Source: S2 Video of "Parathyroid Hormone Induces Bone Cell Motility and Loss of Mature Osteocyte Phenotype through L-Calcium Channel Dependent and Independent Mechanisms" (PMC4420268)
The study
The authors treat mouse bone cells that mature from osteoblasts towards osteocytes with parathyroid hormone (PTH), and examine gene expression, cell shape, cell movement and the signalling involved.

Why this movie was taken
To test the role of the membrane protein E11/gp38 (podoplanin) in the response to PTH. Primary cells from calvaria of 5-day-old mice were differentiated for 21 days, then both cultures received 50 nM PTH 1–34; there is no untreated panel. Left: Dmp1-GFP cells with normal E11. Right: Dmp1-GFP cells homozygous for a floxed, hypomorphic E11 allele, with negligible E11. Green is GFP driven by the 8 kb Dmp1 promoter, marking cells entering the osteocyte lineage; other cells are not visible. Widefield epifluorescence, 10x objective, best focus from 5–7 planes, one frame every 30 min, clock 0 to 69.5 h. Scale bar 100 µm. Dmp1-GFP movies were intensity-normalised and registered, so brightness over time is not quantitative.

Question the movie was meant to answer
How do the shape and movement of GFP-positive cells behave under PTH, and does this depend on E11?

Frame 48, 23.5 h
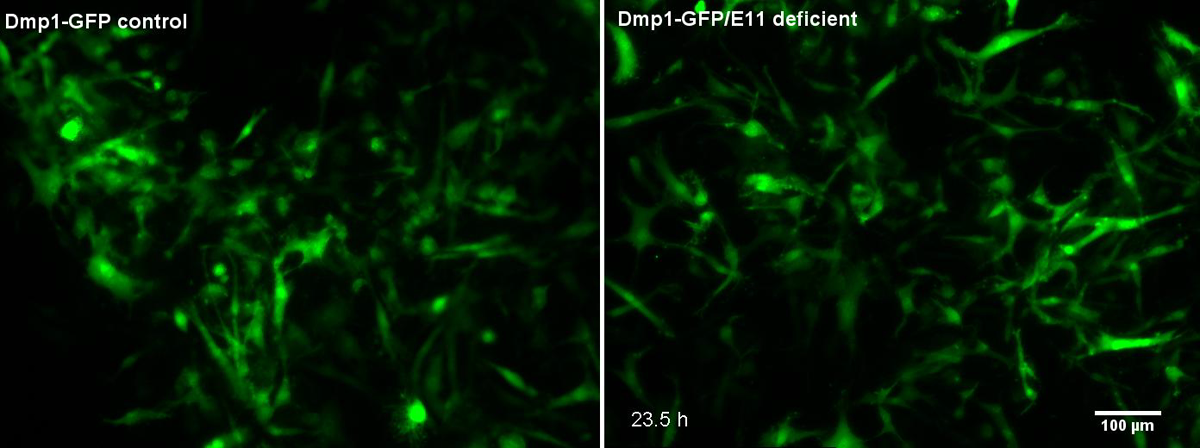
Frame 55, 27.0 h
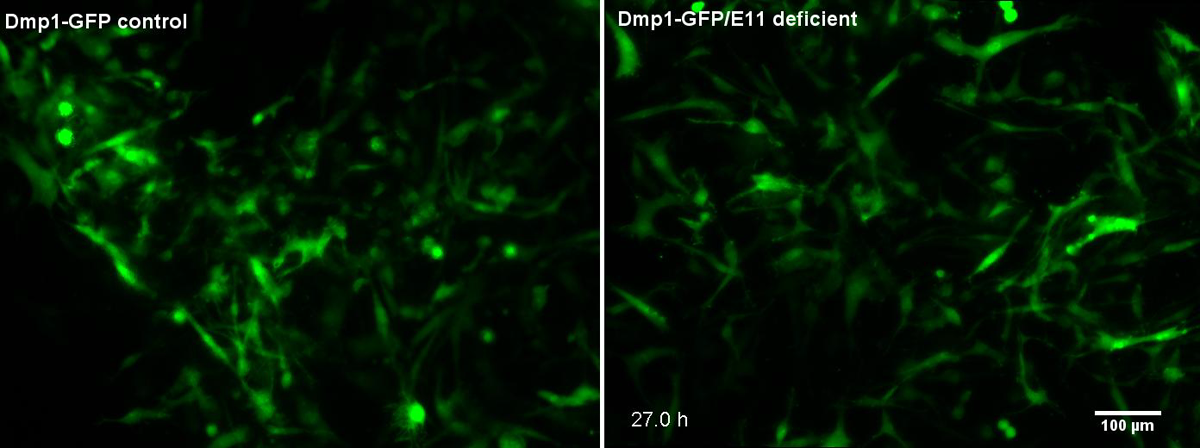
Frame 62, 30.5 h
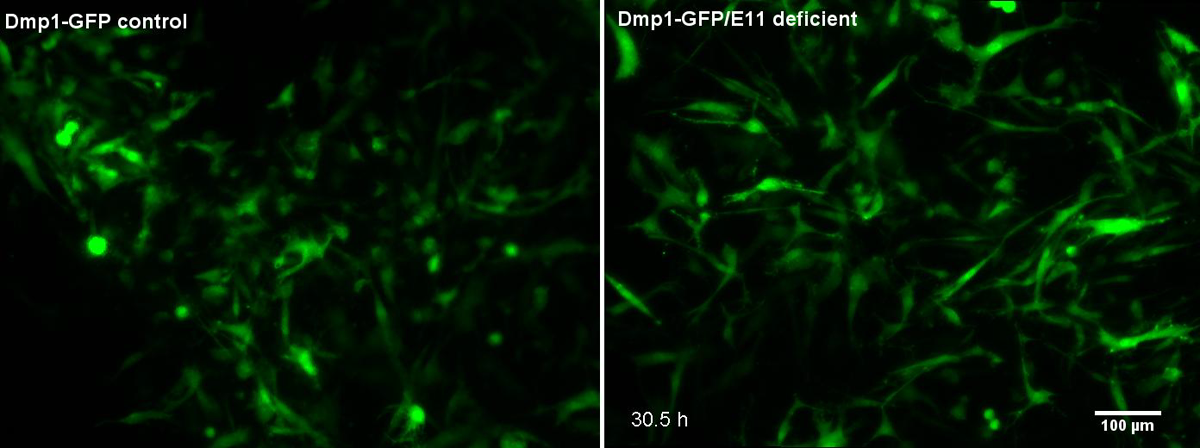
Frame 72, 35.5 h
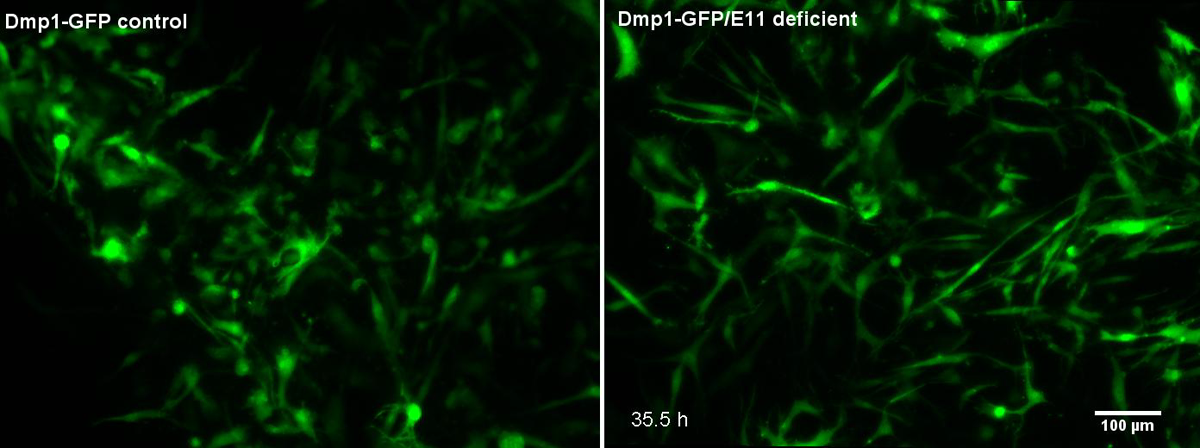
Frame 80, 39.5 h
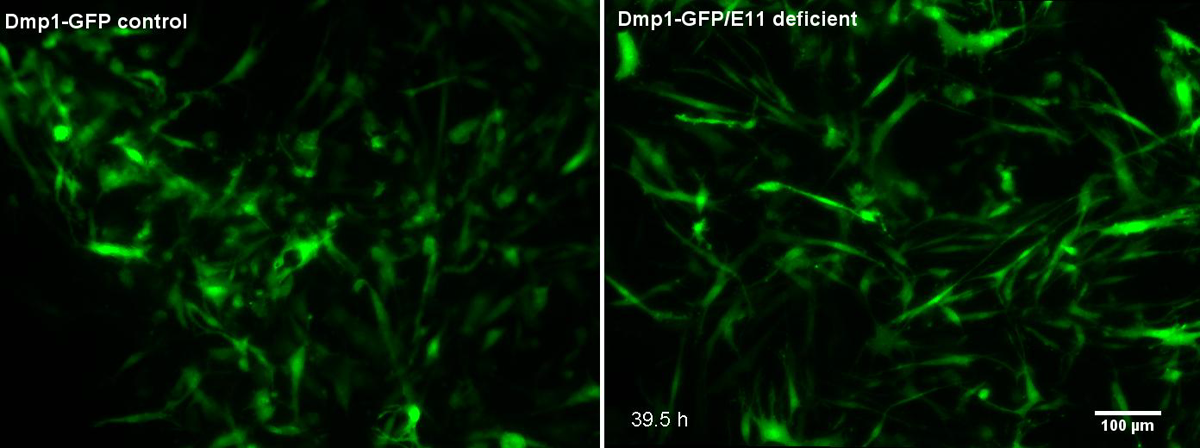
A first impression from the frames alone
Near-equal round halves of one cell stay unspread for many hours and respread about 9 h apart. Frames show a ball becoming two-lobed at 24 h and two near-equal balls by 25 h; they touch again near 30.5 h, one flattens at 32-32.5 h and the other only by about 41 h. Known: daughters normally respread together soon after mitosis, and osteocyte-lineage cells are expected to be leaving the cycle. Inference: division of a Dmp1-GFP-positive cell followed by delayed, unequal recovery of adhesion, possibly unequal fates.

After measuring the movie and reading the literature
One bone cell splits; halves respread hours apart
About a day after parathyroid hormone, one glowing bone cell rounded up and apparently divided, and its two halves stayed round for about 7 and 16 hours before flattening; other cells in the same cultures stay round for hours without dividing.

What cannot be tested comes first: there is no nuclear label, no untreated primary culture and no illumination control. Division is inferred from shape, and the cause of delayed spreading is open.

The event itself is seen. In the control panel one spread Dmp1-GFP cell with a single bright centre contracts to a ball at 23.0 h, is two-lobed at 24.0 h and forms two near-equal balls at 25.0 h. Estimated volume is conserved (about 0.9-1.0 of the mother) and the nearest neighbour is followed separately. One ball flattens at about 32.5 h, the other at about 41 h; both survive. This looks like a division, though two stacked cells are not excluded.

In the E11-deficient panel a band-like cell retracts to one body at 25.5 h and becomes two balls. One flattens at 35-35.5 h, the other at 43 h, with near-equal brightness. Its origin is less clean, because the band has two bright ends beforehand. A third pair at about 25 h is clipped by the frame edge. So 3 pairs were found, 1 in the control panel, and sister timing is available for 2.

Evidence against a special daughter behaviour is direct. Reading all 55 bright round tracks, at least 4 of 7 or more scorable roundings gave no partner, yet those cells also stayed round for hours and respread. One lasted 29 to 35 h. In S1 an IDG-SW3 cell under PTH rounded and respread twice without dividing. Prolonged rounding is thus a reversible state shared with undivided cells, and unequal sister fate is not needed. PTH/cAMP, poor footing on a multilayer or light could each cause it; none is tested. No dividing pair was seen in the crops read from the two other movies.

The source paper describes elongation, motility and marker loss. Its figures for this behaviour are Fig 4 (late stills) and, for the cell line, Fig 3; neither shows division, and the supplements return only titles. The nearest paper opened found 0 of 103 Dmp1-Cre/tdTomato cells arising by mitosis in calvarial culture; bone-chip work suggested but did not directly test proliferation. What remains new is small: a probable division of Dmp1-GFP cells under PTH in two fields, with sisters respreading hours apart in two timed pairs. A nuclear label with EdU, with and without PTH, would settle it.

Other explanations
1. Two overlapping cells retract together and separate. For: no nuclear label, dense patch, saturation, 30 min sampling; volume conservation does not exclude it; the complete repeat has two bright ends from about 20.5 h and goes through ball plus crescent, not a sphere. Against: the target has a single hot spot for hours and a single ball for about 1 h, and the neighbour is accounted for. 0.18 for the target, about 0.35 for the repeat.

2. Apoptosis or fragmentation. For: compact bright balls. Against: both flatten and bright material persists beyond 47 h. 0.02.

3. Light damage. For: prolonged mitosis under illumination is known (PMC10620154, abstract only). Against: the delay follows separation, and neighbours stay motile. Contributor, 0.25; untested.

4. PTH-triggered cell-cycle re-entry. For: all three pairs form at about 25-26 h. Against or missing: n = 3, one field per genotype, no untreated panel. 0.2; untested.

5. Unequal sister fates. For: an 8-9 h gap in 2 timed pairs. Against: undivided cells round for variable times, and the target sisters' area rounds again. 0.1.

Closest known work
Nearest opened: PMC6759523 (passages read). Same: primary calvarial cultures, live imaging, Dmp1 reporter. It reports 0 of 103 Dmp1-Cre/tdTomato cells arising by mitosis and calls them post-mitotic. Differs: another reporter, and no PTH in the passages read. Left as new: one probable division in the control panel (and 2 candidates in the E11-deficient panel) of Dmp1-GFP cells under PTH, with asynchronous respreading timed in 2 of 3 pairs.

PMC3765403 (passages read): Dmp1-lineage cells leaving bone chips dedifferentiate; proliferative capacity suggested but 'not directly tested'; Dmp1-GFP off in outgrowths.

Not opened, abstract only: PMC6761144 (dedifferentiation), PMC10620154 (light-prolonged mitosis), PMC3382600 (confined division).

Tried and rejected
Automatic ball and pair counts were unspecific, so replaced by reading every one of 55 tracks by eye. Brightness conservation is not usable in the target (saturation, normalisation). The neighbour as second ball was rejected by tracking. The top-edge pair gives no reliable sister timing (clipped). The sibling-ratio measurement locked on to the wrong peak in frames 53, 55, 56 and 71 and is not used there; the top pair is saturated. Death rejected. No pairs in the S1/S3 crops, only single balls.

